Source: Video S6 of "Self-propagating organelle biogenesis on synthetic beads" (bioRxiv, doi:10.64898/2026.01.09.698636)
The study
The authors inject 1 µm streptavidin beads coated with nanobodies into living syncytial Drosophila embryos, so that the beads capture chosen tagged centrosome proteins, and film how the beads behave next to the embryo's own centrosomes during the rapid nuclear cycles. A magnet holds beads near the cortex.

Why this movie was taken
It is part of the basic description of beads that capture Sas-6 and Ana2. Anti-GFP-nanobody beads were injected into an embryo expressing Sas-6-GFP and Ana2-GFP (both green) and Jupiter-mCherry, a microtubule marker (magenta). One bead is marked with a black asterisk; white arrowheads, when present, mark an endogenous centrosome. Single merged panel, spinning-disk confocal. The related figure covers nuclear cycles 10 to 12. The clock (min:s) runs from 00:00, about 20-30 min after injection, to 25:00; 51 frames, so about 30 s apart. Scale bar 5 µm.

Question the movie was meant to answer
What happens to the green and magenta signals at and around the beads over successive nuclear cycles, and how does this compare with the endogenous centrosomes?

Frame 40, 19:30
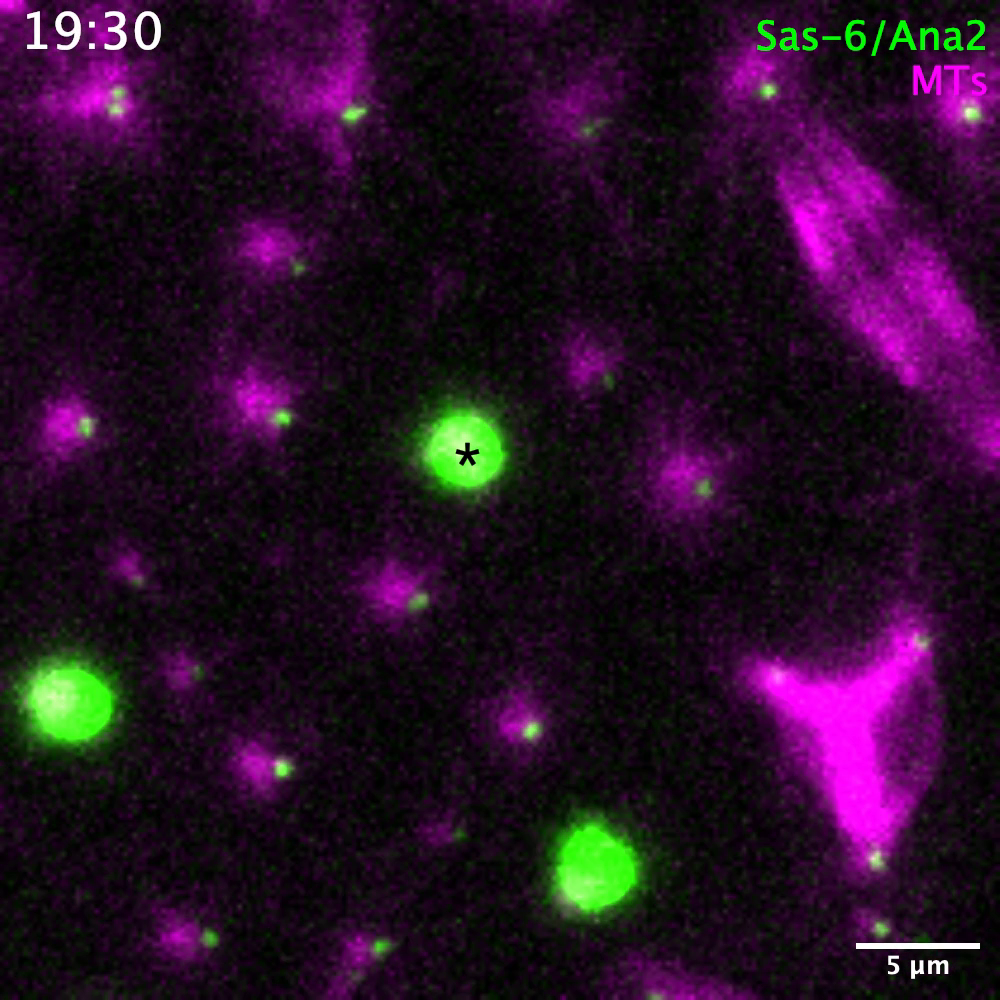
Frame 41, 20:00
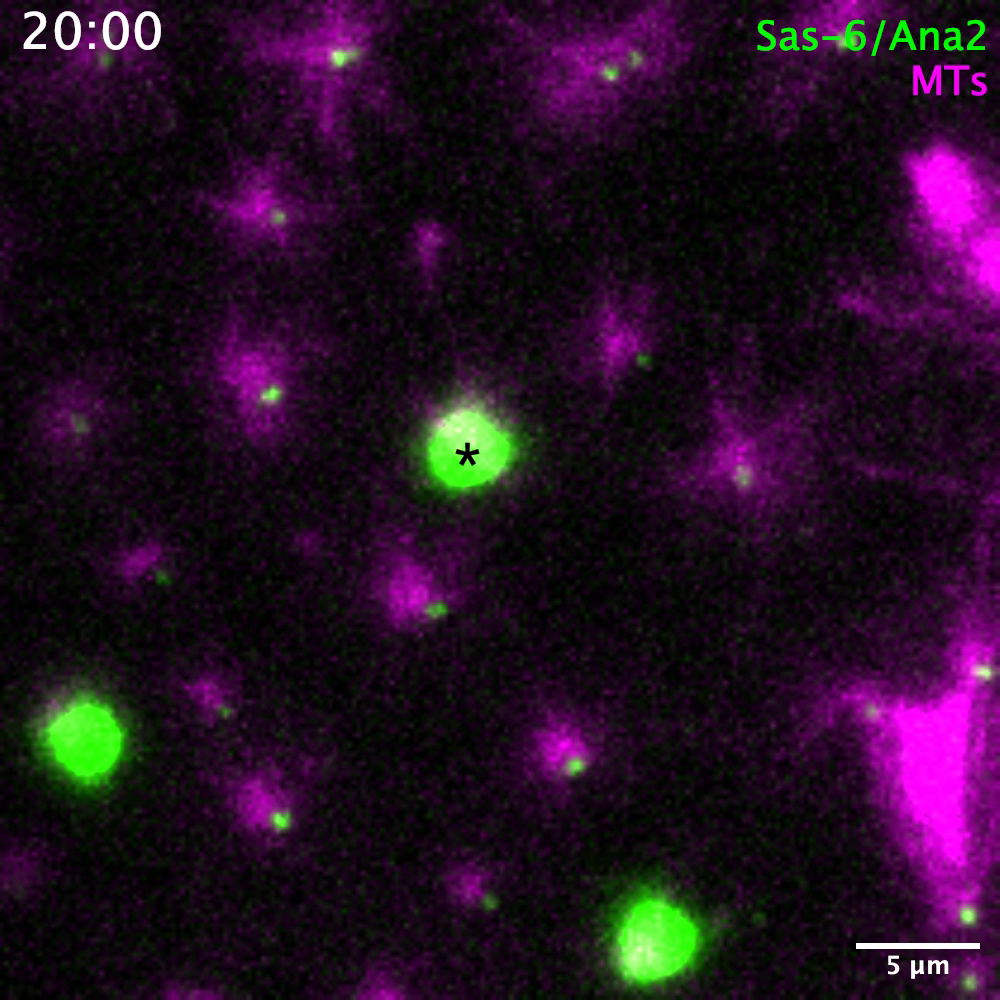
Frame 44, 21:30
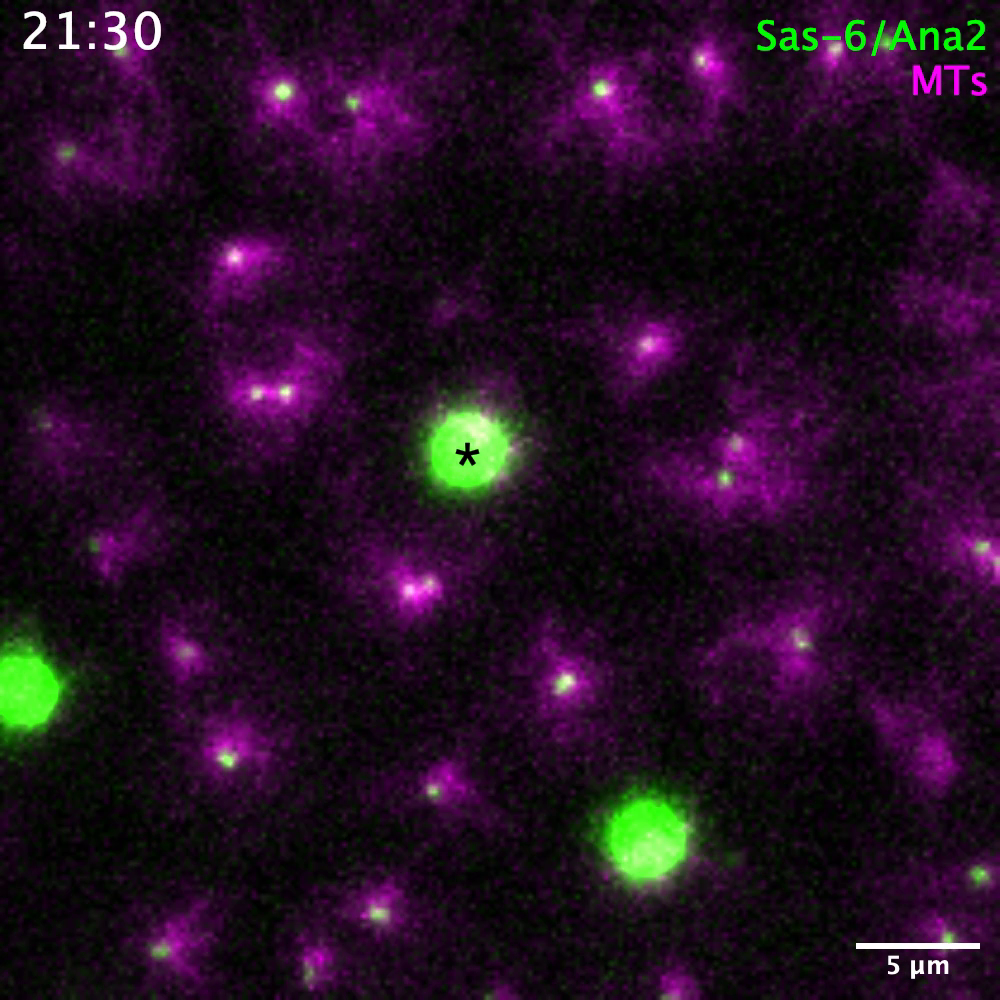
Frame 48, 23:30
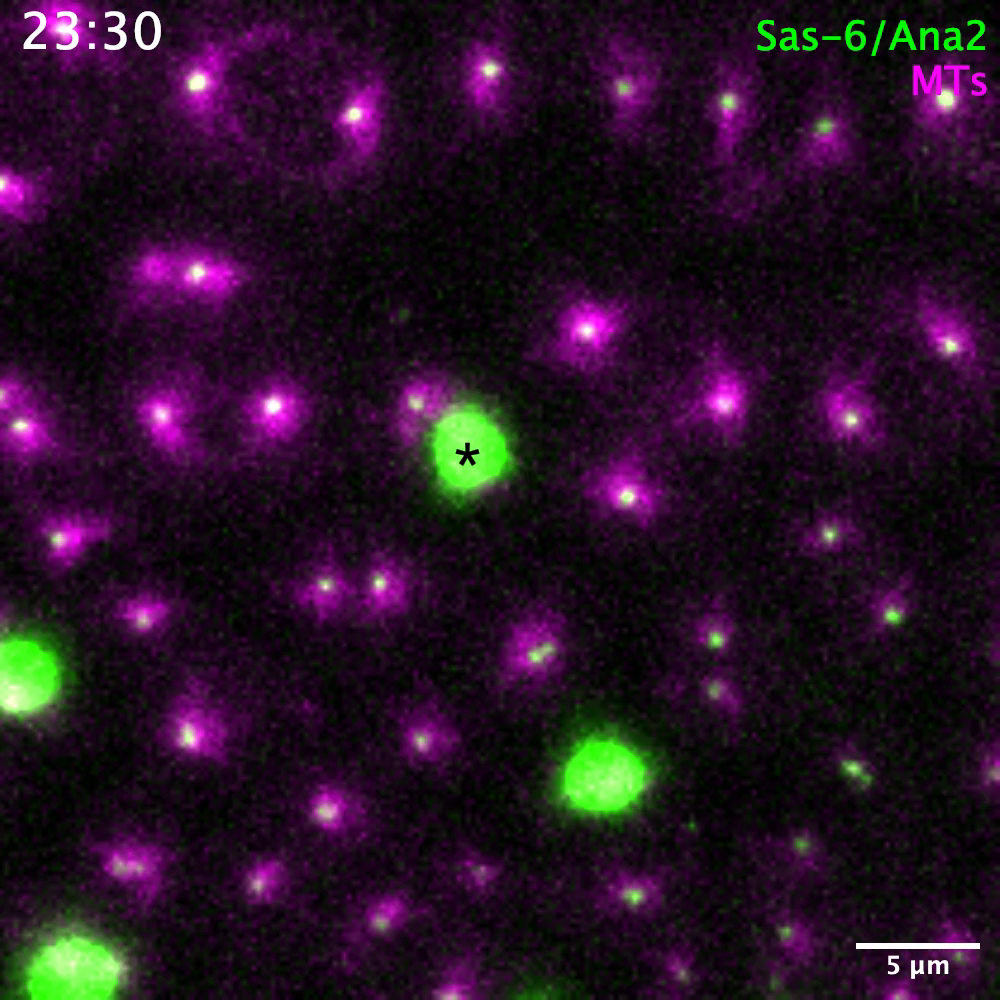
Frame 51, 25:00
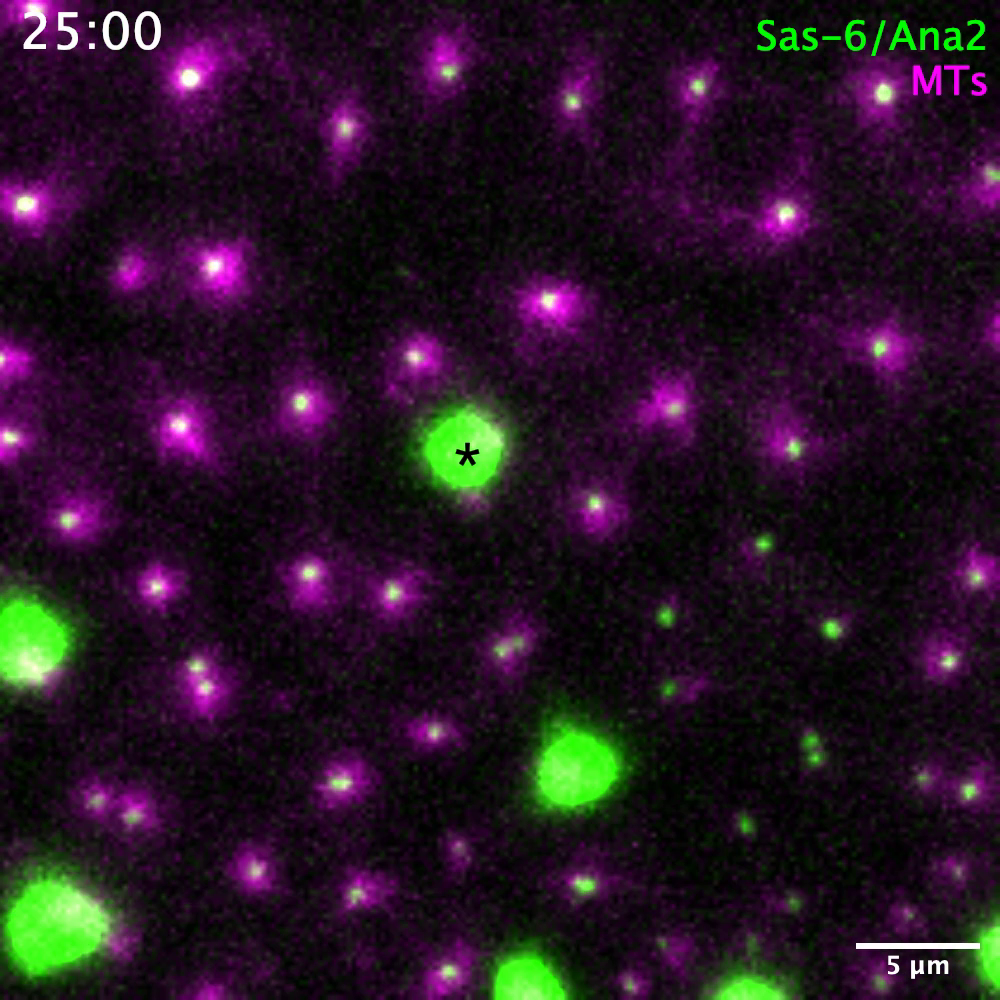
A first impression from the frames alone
After an abnormal three-poled mitosis, a local group of endogenous and bead-derived centrosomes keeps Sas-6/Ana2 but loses microtubules. Seen: after 23:00 Jupiter fades around this contiguous group, while Sas-6/Ana2 points stay sharp, pairs keep separating, and most foci elsewhere keep compact asters. The lower pole is already weak at about 22:00. Known: centrosome inactivation after damaged or failed mitosis occurs in fly embryos. Inference: the centriole cycle and the microtubule-organising state come apart locally, as would follow from a signal from missegregated chromatin or local loss of pericentriolar material. Both origins are affected, so this is not a weakness peculiar to bead products.

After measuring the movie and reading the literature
Centrosomes lose microtubules after a three-poled division
In one filmed event in a fly embryo, the six foci descended from the poles of a three-poled spindle, and two particles beside them, lost nearly all their microtubules while keeping core centriole proteins; why this happened was not tested.

The cause was not testable here: there is no DNA, PCM or Chk2 marker, and bipolar and three-poled divisions were not counted against each other. What follows is one well-measured event.

A syncytial fly embryo carrying Sas-6/Ana2 beads formed a Y-shaped spindle whose third pole appears to be bead-derived. After division each pole gave a pair of Sas-6/Ana2 foci. Until 23:00 two of the three pole families had substantial asters; the lower one was already weak. By 25:00 all six descendants were nearly bare: median ring signal fell from 74 to 9, while the other tracked foci stayed at 86-98. Green persisted and pairs resolved or moved apart.

Two corrections matter. First, the patch is not only the tripolar family: two tracked non-pole foci also lost their asters. Yet three foci to the right kept theirs, and one affected particle was nearly bare in the previous metaphase, so a spreading signal is only possible. Second, this movie is a crop of Video S3 (correlation 0.97), so S3 extends the event without repeating it. There the group stayed below the lowest tenth of its surroundings for at least 2.5 minutes. After that, normal asters shrank too and few foci could be followed; a late rise may be recovery or an incoming spindle. Late spindle-like bodies then appeared in the gap.

Projected 41-section stacks, sharp green foci and stable neighbours argue against focus loss and bleaching. Local mitotic advance and depletion near beads remain fair rivals.

Elsewhere the evidence is mixed. In Video S4, which appears to be another embryo, bare green foci followed a spindle with a bead pole, but their descent is inferred because that spindle left the frame. In Video S8, descendants of a three-poled figure kept asters and built the next spindle. Video S9 stops too soon. S3 also holds a bare cluster without a traced three-poled origin. Among three-poled figures followed through, loss occurred in 1 of 2.

The likeliest reading is a known response: abnormal nuclei withdraw and their centrosomes are inactivated. PMC3566930 describes this with Chk2 dependence in mutants, and PMC4051582 describes nuclear fallout. The source shows the bare foci in Figure S3 without comment, and says bead and particle poles behave much like endogenous ones, using stills ending at three minutes. New is a live example that includes a putative bead-derived pole. Labelled histone and Cnn, with Chk2 mutants and counts of both spindle types, would decide.

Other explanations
1. Local early entry into mitosis, when free particles shrink their asters: about 18%. For: a lower-right free focus had MT 18-28 at the previous metaphase. Against: bright left-half foci then kept a median of 74-82, minimum 47-55, and the group was bare about 3 min before neighbouring spindles formed.
2. Local depletion of PCM or tubulin by crowded beads and particles: about 15%. For: non-pole foci affected; low-MT foci near beads in S3, S4 and S8. Against: bright foci in the bead-rich left half of S6 keep asters.
3. Loss of nuclear attachment alone: about 6%. Many particles without evident nuclei keep asters, but nuclei are unlabelled.
4. Asters out of focus: about 4%. Methods state 41 sections at 0.5 µm, projected, and green stays sharp.
5. Bleaching or display scaling: about 2%; other foci in the same frames are stable.

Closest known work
Nearest: PMC3566930 (opened in passages). mof heterozygous fly embryos show nuclear fallout, free centrosomes, short anastral spindles and Chk2-linked centrosome inactivation; a chk2 mutation reduced fallout. It cites Sibon 2000 and Takada 2003, which I could not open. Same: centrosome failure around abnormal nuclei in syncytial embryos. Different: a mutant, immunostaining in the passages read.
PMC4051582 (opened in passages): luna embryos show nuclear fallout with centrosomes staying at the periphery, stained for gamma-tubulin or Cnn; there PCM markers are kept.
PMC3154958 (abstract only): centrosome attachment to nuclei; weaker match.
Left as new: one live example in which Sas-6/Ana2 foci persist and pairs move apart while Jupiter asters are lost, including a putative bead-derived pole.

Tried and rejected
Focus loss (projected stacks, sharp green); bleaching and display scaling (neighbours stable); one-frame fluctuation (S3 extends it at least 2.5 min); weakness only of bead products (endogenous poles also affected). Failed or weak tests: automatic low-MT detection in S8 returned scale-bar artefacts plus dim foci near beads, so S8 was judged by eye; in S4 one repeated hit follows the yellow asterisk label and was discarded; group tracking in S3 failed after about 48 min, so recovery is undecided; no systematic comparison with bipolar divisions was made.

